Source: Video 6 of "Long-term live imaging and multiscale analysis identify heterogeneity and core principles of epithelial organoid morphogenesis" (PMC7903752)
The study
The authors grow mouse pancreas-derived organoids and human bile-duct-cancer organoids in gel inside thin FEP-foil cuvettes, film them for days by light sheet and bright-field microscopy, and build a mechanical model of single organoids.

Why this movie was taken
It is part of the description of single-cell and whole-organoid behaviour. It shows two neighbouring mouse pancreas organoids, cropped from a whole culture in one cuvette. All cells carry the nuclear marker Rosa26-nTnG (grey), so only nuclei are visible. It is a 3D rendering made in Arivis Vision4D; software-segmented nuclei appear as coloured objects, and colours are not a second stain. Cells were also tracked. Light sheet stacks, 20x detection, one every 30 min; the caption says 20 h, the main text mentions 48 h for what seems to be the same pair. No clock is visible in the two frames seen. Box axes are in µm. The viewing angle differs between the first and last frames.

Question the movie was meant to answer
How do the nuclei of each organoid look and move over time, and how do the two neighbours compare?

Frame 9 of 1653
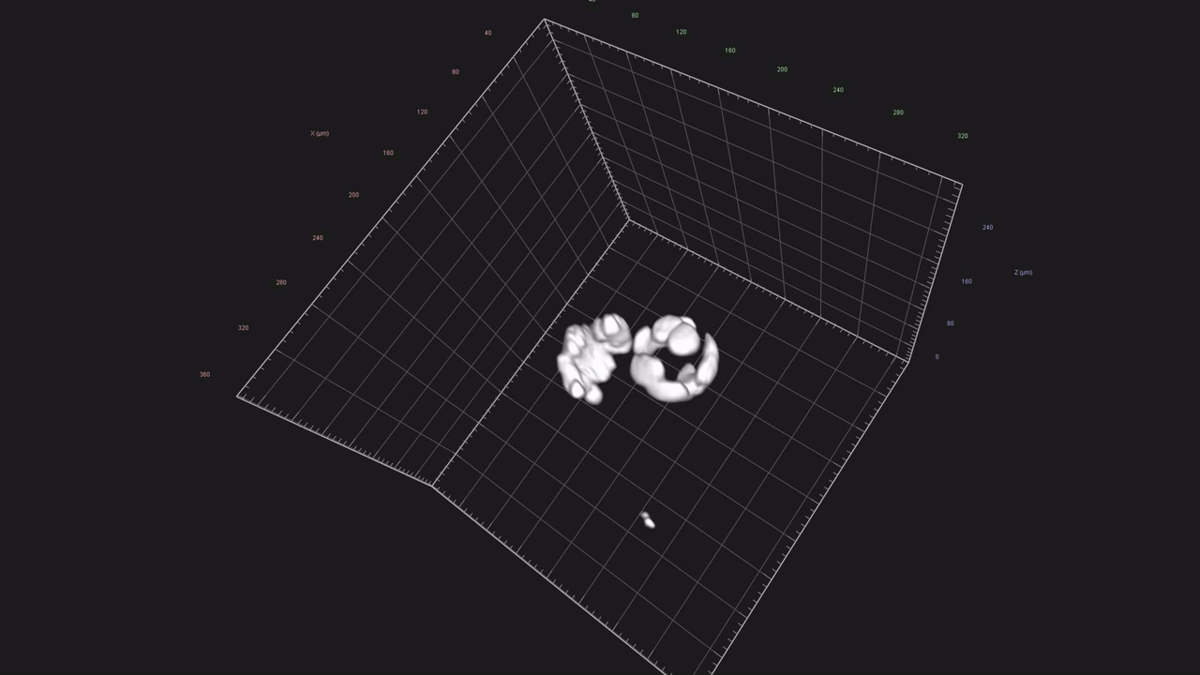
Each organoid is a small closed epithelium, probably grown from duct-like pancreas cells. In such organoids, a single cell layer generally faces the gel with its basal side and a fluid-filled lumen with its apical side. Ion transport draws water into the lumen, whose pressure stretches the wall, while cell division adds area and cell-cell junctions keep the sphere sealed. Rosa26-nTnG marks only the nuclei, so cell borders and the lumen must be inferred from nuclear positions. Following those nuclei over hours can show division, loss, rearrangement or rotation of the epithelium, and whether neighbours sharing one gel behave alike.

At the start both organoids are small, roughly 65-80 µm across once the perspective of the box is allowed for, and nearly touching. One already seems to be organised around a cavity: its nuclei form a shell about a nucleus-free centre, some rounded, others curved and elongated along the wall, as expected if that wall is thin or stretched. The other's nuclei are packed into an irregular cluster with no clear central space; it may be less inflated or folded, though viewing angle could hide a lumen. The tiny separate pair of labelled bodies is probably nuclear remnants from dead cells.

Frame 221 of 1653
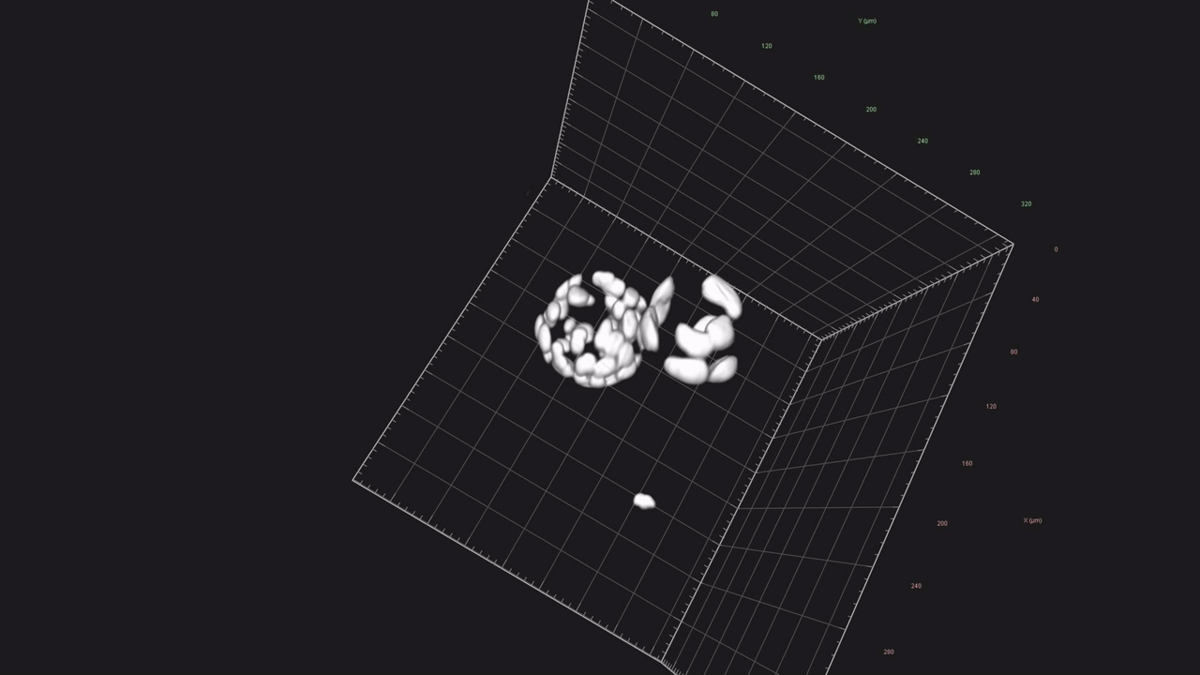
The first organoid compacts before it hollows out. Its irregular cluster draws together into a tight knot about 50 µm across, with a few small labelled bodies at its edge that could be shed or dying cells. The knot then swells into a dome of several dozen tightly packed small nuclei, about 60-65 µm wide, which opens into a closed shell around a nucleus-free interior, some 95 µm across. This order fits cells pulling together and polarising, then filling a shared lumen with fluid that spreads the nuclei. The changing view also exposes the interior. Division probably contributes over these roughly nine hours, if each new arrangement is one 30-min stack, but nuclei cannot be counted in the knot, so no gain can be measured.

The other organoid shows no clear gain in cells. Its near-continuous ring separates into roughly eight large, well-spaced nuclei while it widens modestly, from about 75 to 85 µm, as expected if few cells are spread over an expanding wall. Large nuclei might reflect flattened or polyploid cells. Where the organoids meet, its lens-shaped nuclei lie along the interface, probably flattened in a thin wall pressed by its neighbour.

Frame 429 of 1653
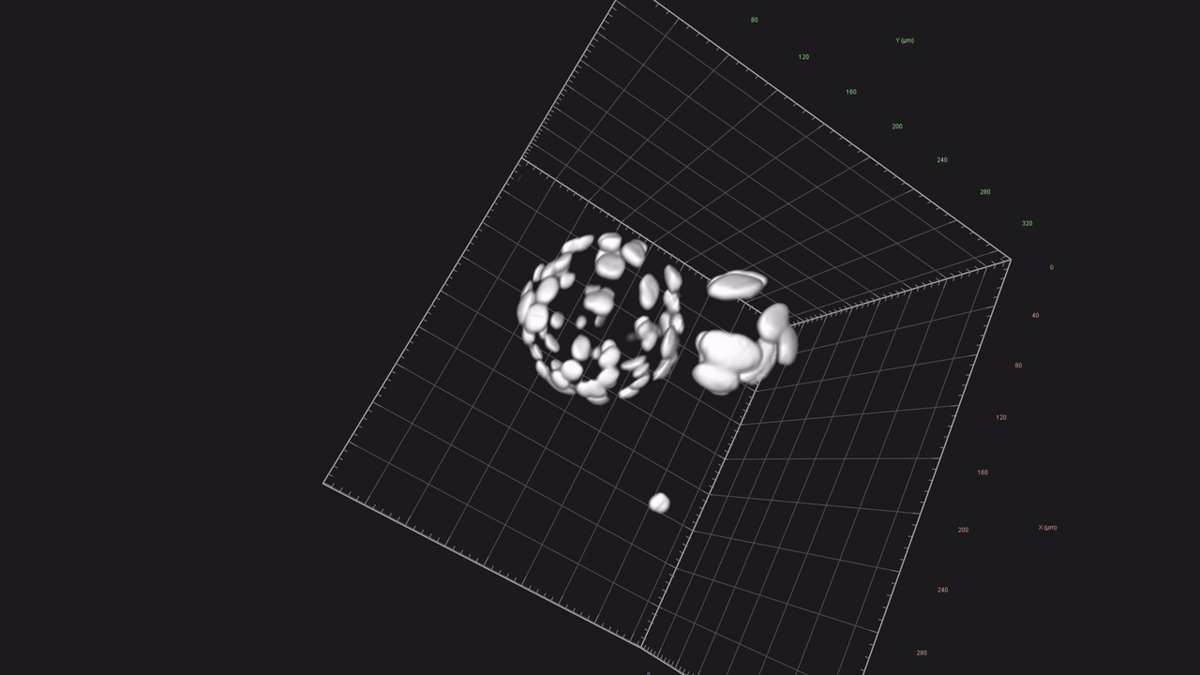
The larger organoid is inflating faster than it adds cells, while its neighbour turns and grows little. Over about nine hours of stacks the larger shell expands steadily from some 95 µm to roughly 135-140 µm across, doubling its surface. Its nuclei do not multiply to match, so they sit farther apart, many as flat lenses along the rim. This fits fluid secreted into the lumen stretching each cell, though some divisions could go unseen.

The few large nuclei of the neighbour circle together by about a quarter turn: the lens-shaped nucleus at the contact side moves to the top as the curved top nucleus shifts to the far side. The box barely turns, so this is probably collective rotation. In other epithelial spheres, cells drive this by crawling in concert over their basal matrix.

That lens-shaped nucleus stays flat after leaving the interface, which weakens my suggestion that pressure from the neighbour flattened it.

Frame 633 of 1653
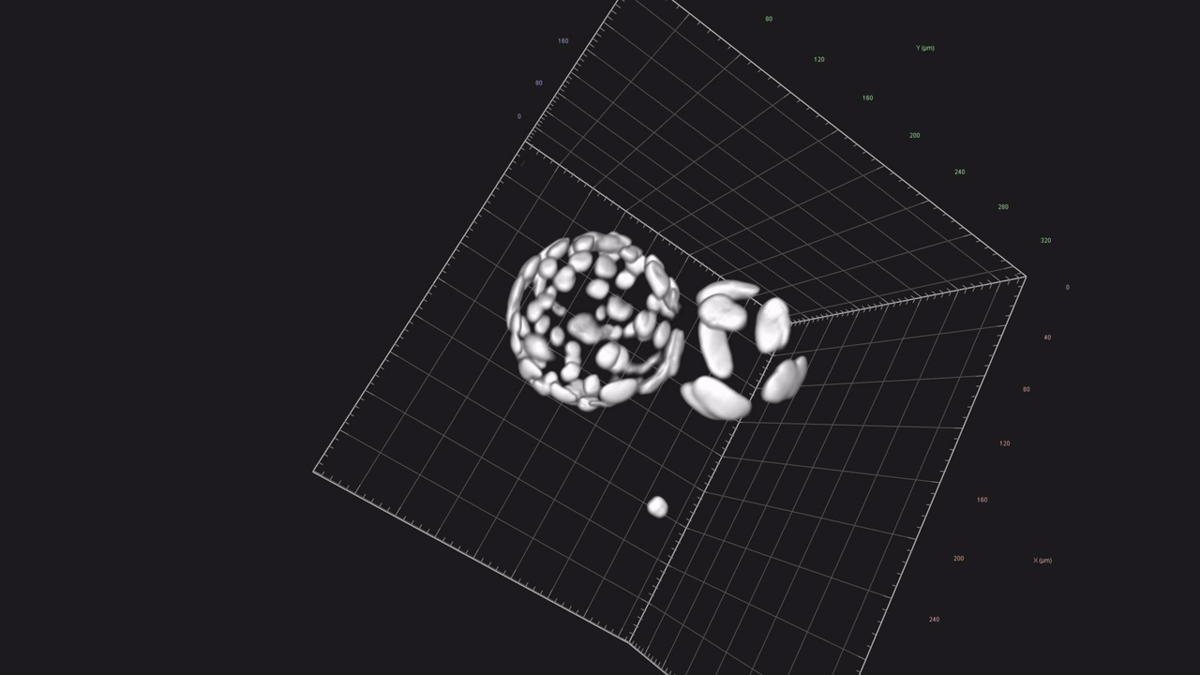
The larger organoid deflates abruptly and then slowly refills. Between two consecutive stacks, so within about half an hour, its shell shrinks by about a quarter in diameter, from roughly 140 to 105 µm. It thereby loses more than half its enclosed volume while the nuclei crowd together. It then expands steadily and is back near 140 µm about eight hours later. Its neighbour does not shrink, so a change in scale or a gel-wide disturbance is unlikely. Probably lumen pressure briefly opened the stretched wall, fluid leaked out, the elastic cells recoiled, and the junctions resealed so that secretion could refill the cavity. In pancreatic organoids, how leaky the epithelium is does set lumen pressure [PMC12807866]. The leak itself is not visible here.

At its former size the shell now looks more densely populated than before, which hints at division during refilling, though single mitoses cannot be made out.

The neighbour's few large nuclei spread into an open ring as it reaches about 100 µm, consistent with modest inflation. Its flat nuclei stay near the top, so the coordinated rotation does not clearly continue.

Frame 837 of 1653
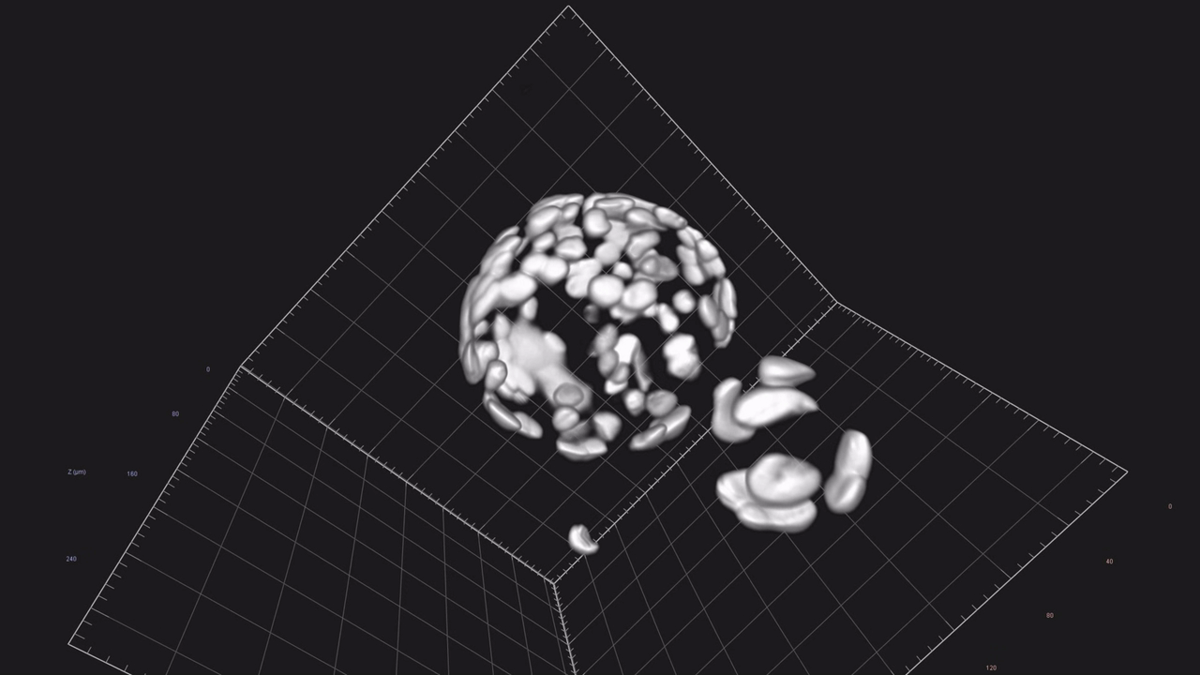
The larger organoid keeps inflating after its deflation, with no second collapse so far, so its wall seems to have resealed and its lumen is still filling. The view zooms in, but after correcting for that its shell still grows by roughly a sixth in diameter, from about 140 to 160-165 µm. Many nuclei still lie close together despite the larger surface, so division probably adds cells alongside stretching.

Hazy patches, larger than a nucleus, appear in different parts of this shell. Some could be dividing cells, whose nuclear-targeted reporter spreads through the cytoplasm when the envelope breaks down. The broad patch now present, some 40 µm long beside a sparsely populated area, is more likely several merged nuclei or blur.

The neighbour keeps its few large nuclei and stays near 100 µm across; their apparent shift may only reflect the tilting view. The isolated body separates into two, looks lobed, then compact again, consistent with shifting nuclear fragments, though a living cell or pair is possible.

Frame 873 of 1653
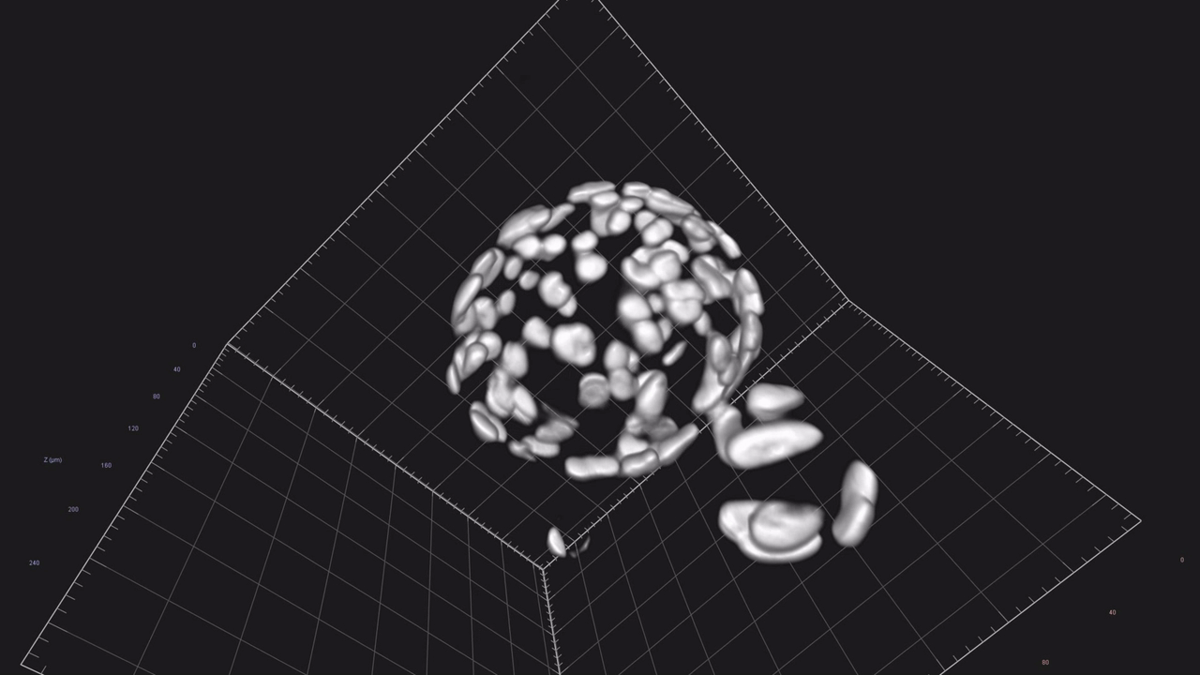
The larger organoid is inflating only slowly. The view is still zooming in, and after allowing for this its shell widens by just a few per cent, to some 165-170 µm, over about two hours of stacks. Its nuclei spread more evenly, as expected if the wall stays stretched over a filled lumen. Its wall overlaps its neighbour in this view, whose large nuclei keep their arrangement and shape. With so little growth, this is no real test of whether contact pressure can displace them.

The hazy patches prove short-lived: the broad one breaks up into separate nuclei within a few stacks, while another, some 35-40 µm across, appears near the centre, contracts and is replaced by bright nuclei. The broad patch spans two or three nuclei and resolves into several, so it is best read as crowded or blurred nuclei that were briefly not separated. The rounder one could be one dividing cell whose reporter fills the cytoplasm after nuclear envelope breakdown, but its size suits blur or merging as well. I can trace no mitotic figure and no daughter pair, so division remains unproven.

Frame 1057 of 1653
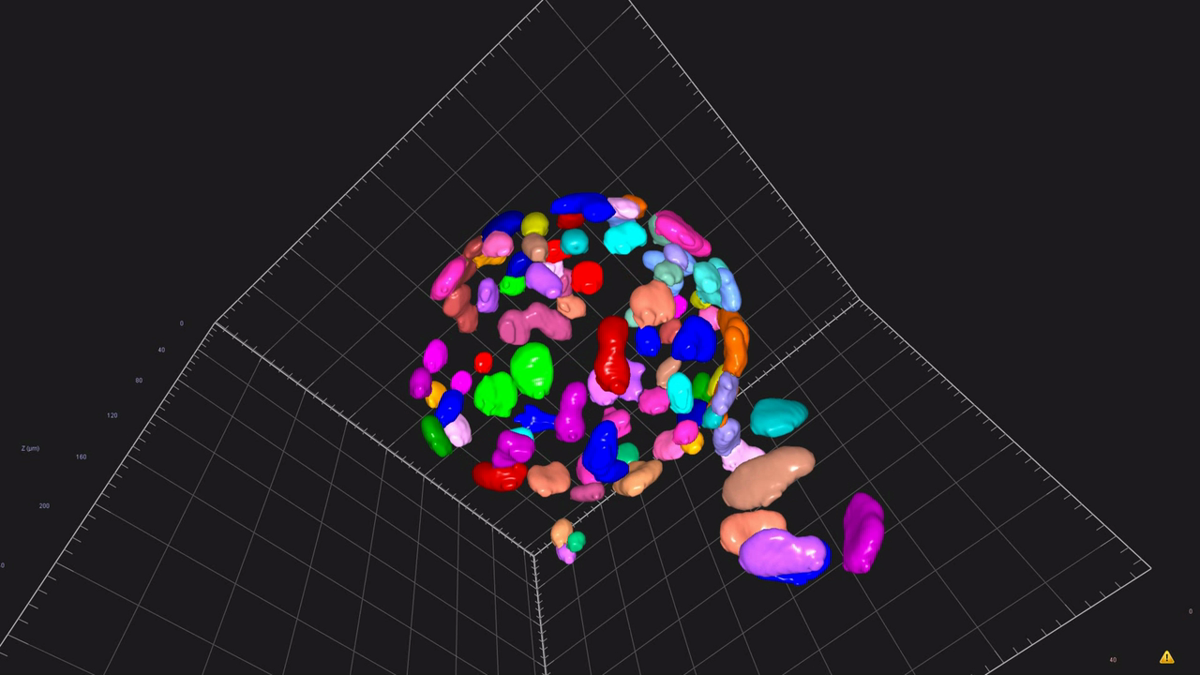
The larger organoid has almost stopped growing: its shell changes by no more than a few per cent and shows no second collapse. Its epithelium stays a closed shell of about 170 µm, suggesting that lumen pressure and wall tension are nearly balanced. The stillness while the segmented nuclei fade in is a playback hold, not a pause in cell movement.

Before the hold, large, dim bodies appear among bright compact nuclei, and segmentation takes each as one oversized object. Some could be mitotic cells whose reporter has spread into the cytoplasm, but lobed or elongated objects look more like touching nuclei merged by software, so object counts are not exact cell counts.

The neighbour's few nuclei draw closer together at the hold and stand apart again after it. The arrangement after the hold repeats the one just before it, down to the isolated remnants, so playback advanced by about one stack and then stepped back. The nuclei therefore regrouped within the wall between two nearby stacks, without a gain in number, and the later separation is not a second movement. Their bulk in more than one dimension favours truly enlarged, perhaps polyploid, nuclei over flattening alone.

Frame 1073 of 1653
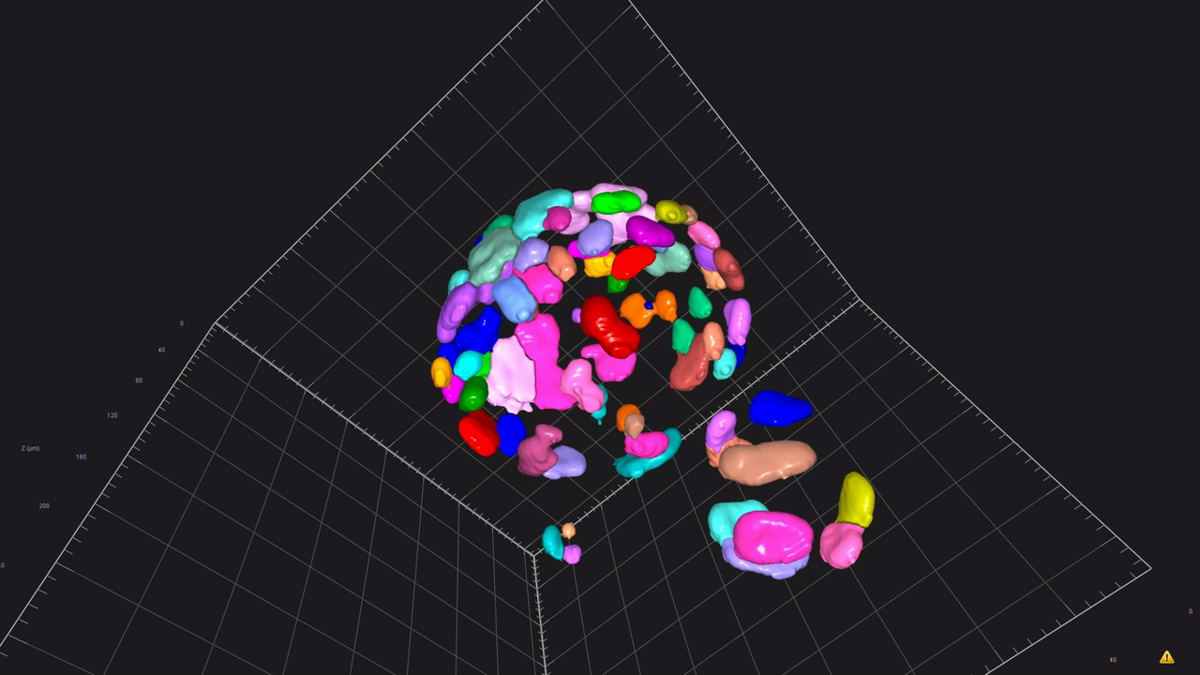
The film now runs backward: the crowded, ragged stretch of wall seen before the hold returns. Read in true order, the larger organoid widens by a few per cent to about 170 µm. Its nuclei change from an uneven to an even spread, first crowding on the side away from the neighbour with a nearly bare stretch facing it, then populating the whole wall. Cells may have moved within the wall, but part of the change is in the segmentation: the broad, ragged objects on the crowded side coincide with the earlier hazy patch and are probably several unresolved nuclei, so the smaller object count does not show cell loss. No leak is needed to explain the apparent shrinkage.

In the neighbour, the single elongated nucleus on the far side is cut into two touching bodies at the earlier time points, each about half its length. Since the true order is from two to one, this is not a division. Two abutting nuclei resolved only in some stacks, or one notched nucleus split by software, would look the same. Some of the oversized nuclei I called polyploid may therefore be pairs, while the others keep their size and place.

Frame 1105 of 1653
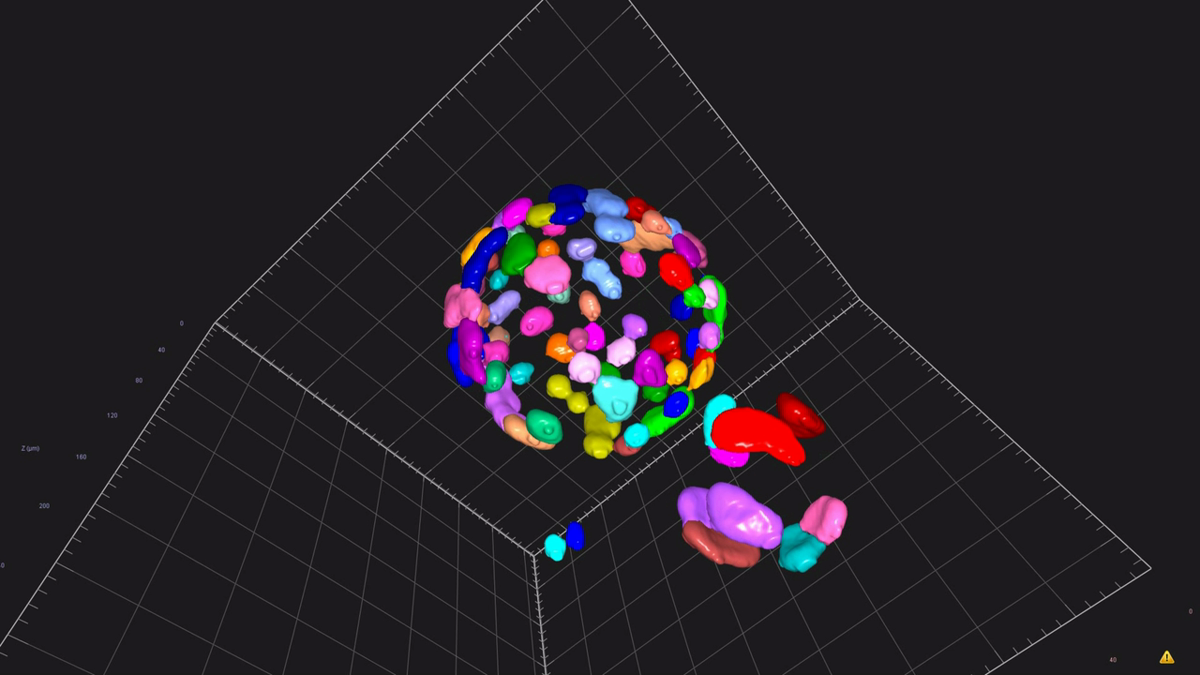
The film still runs backward, so the apparent shrinkage of the larger organoid is its inflation seen in reverse. In true order its shell first stays near 155 µm and then resumes growing, gaining roughly a tenth in diameter over a few hours. This fits a lumen that keeps filling after a near standstill, either because secretion outpaced leakage again or because the wall yielded; the nuclei alone cannot separate these. In true order the evenly spread nuclei give way to ragged sheets and a bare stretch facing the neighbour. The sheets are probably nuclei that segmentation failed to separate, so they argue against cell loss.

The neighbour does not shrink in either direction. Its nuclei shift together around their centre, those nearest the larger organoid moving one way and those opposite the other, so modest collective rotation is likely, although its true sense is the reverse of what is shown. The two touching bodies travel as a pair without separating, which suits adjacent nuclei or one nucleus cut in two.

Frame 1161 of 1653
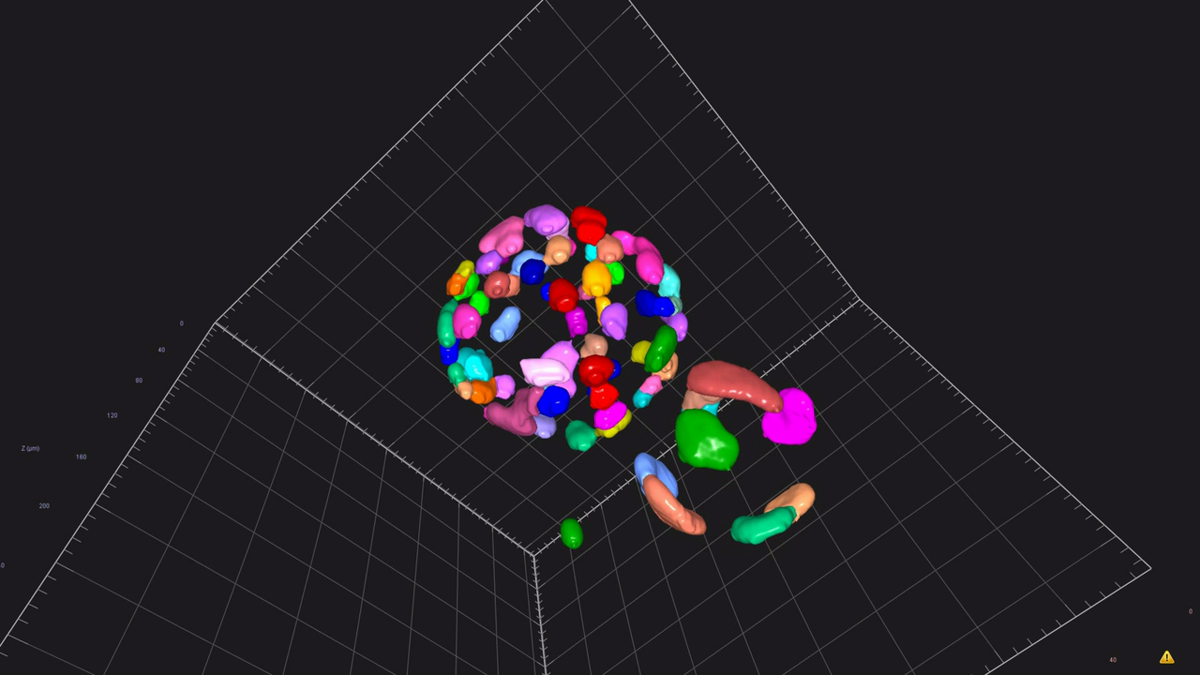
Still in reverse, this stretch shows part of the larger organoid's steady refilling. In true order its shell grows from about 138 to just over 150 µm within some eight hours, most of it in one sustained rise, and then levels off. Separate nuclear objects increase by roughly a quarter to a third, slightly more than the wall area. Division therefore probably keeps pace with stretching here, although merged or missed nuclei make the count approximate and no single division can be followed. Cells are neither lost nor is any fluid leaking.

The neighbour does not shrink. In true order its large near-side nucleus leaves the long curved nucleus, is dented and notched on the way, and ends beside the nuclei opposite, while the open ring around the nucleus-free centre narrows. The group also shifts away as the larger shell expands. This suggests collective turning plus rearrangement of deformable nuclei, with some pushing possible. The touching pair travels together throughout. The isolated remnant is one object earlier and two later, so its number reflects fragments coming apart or being resolved rather than two living cells.

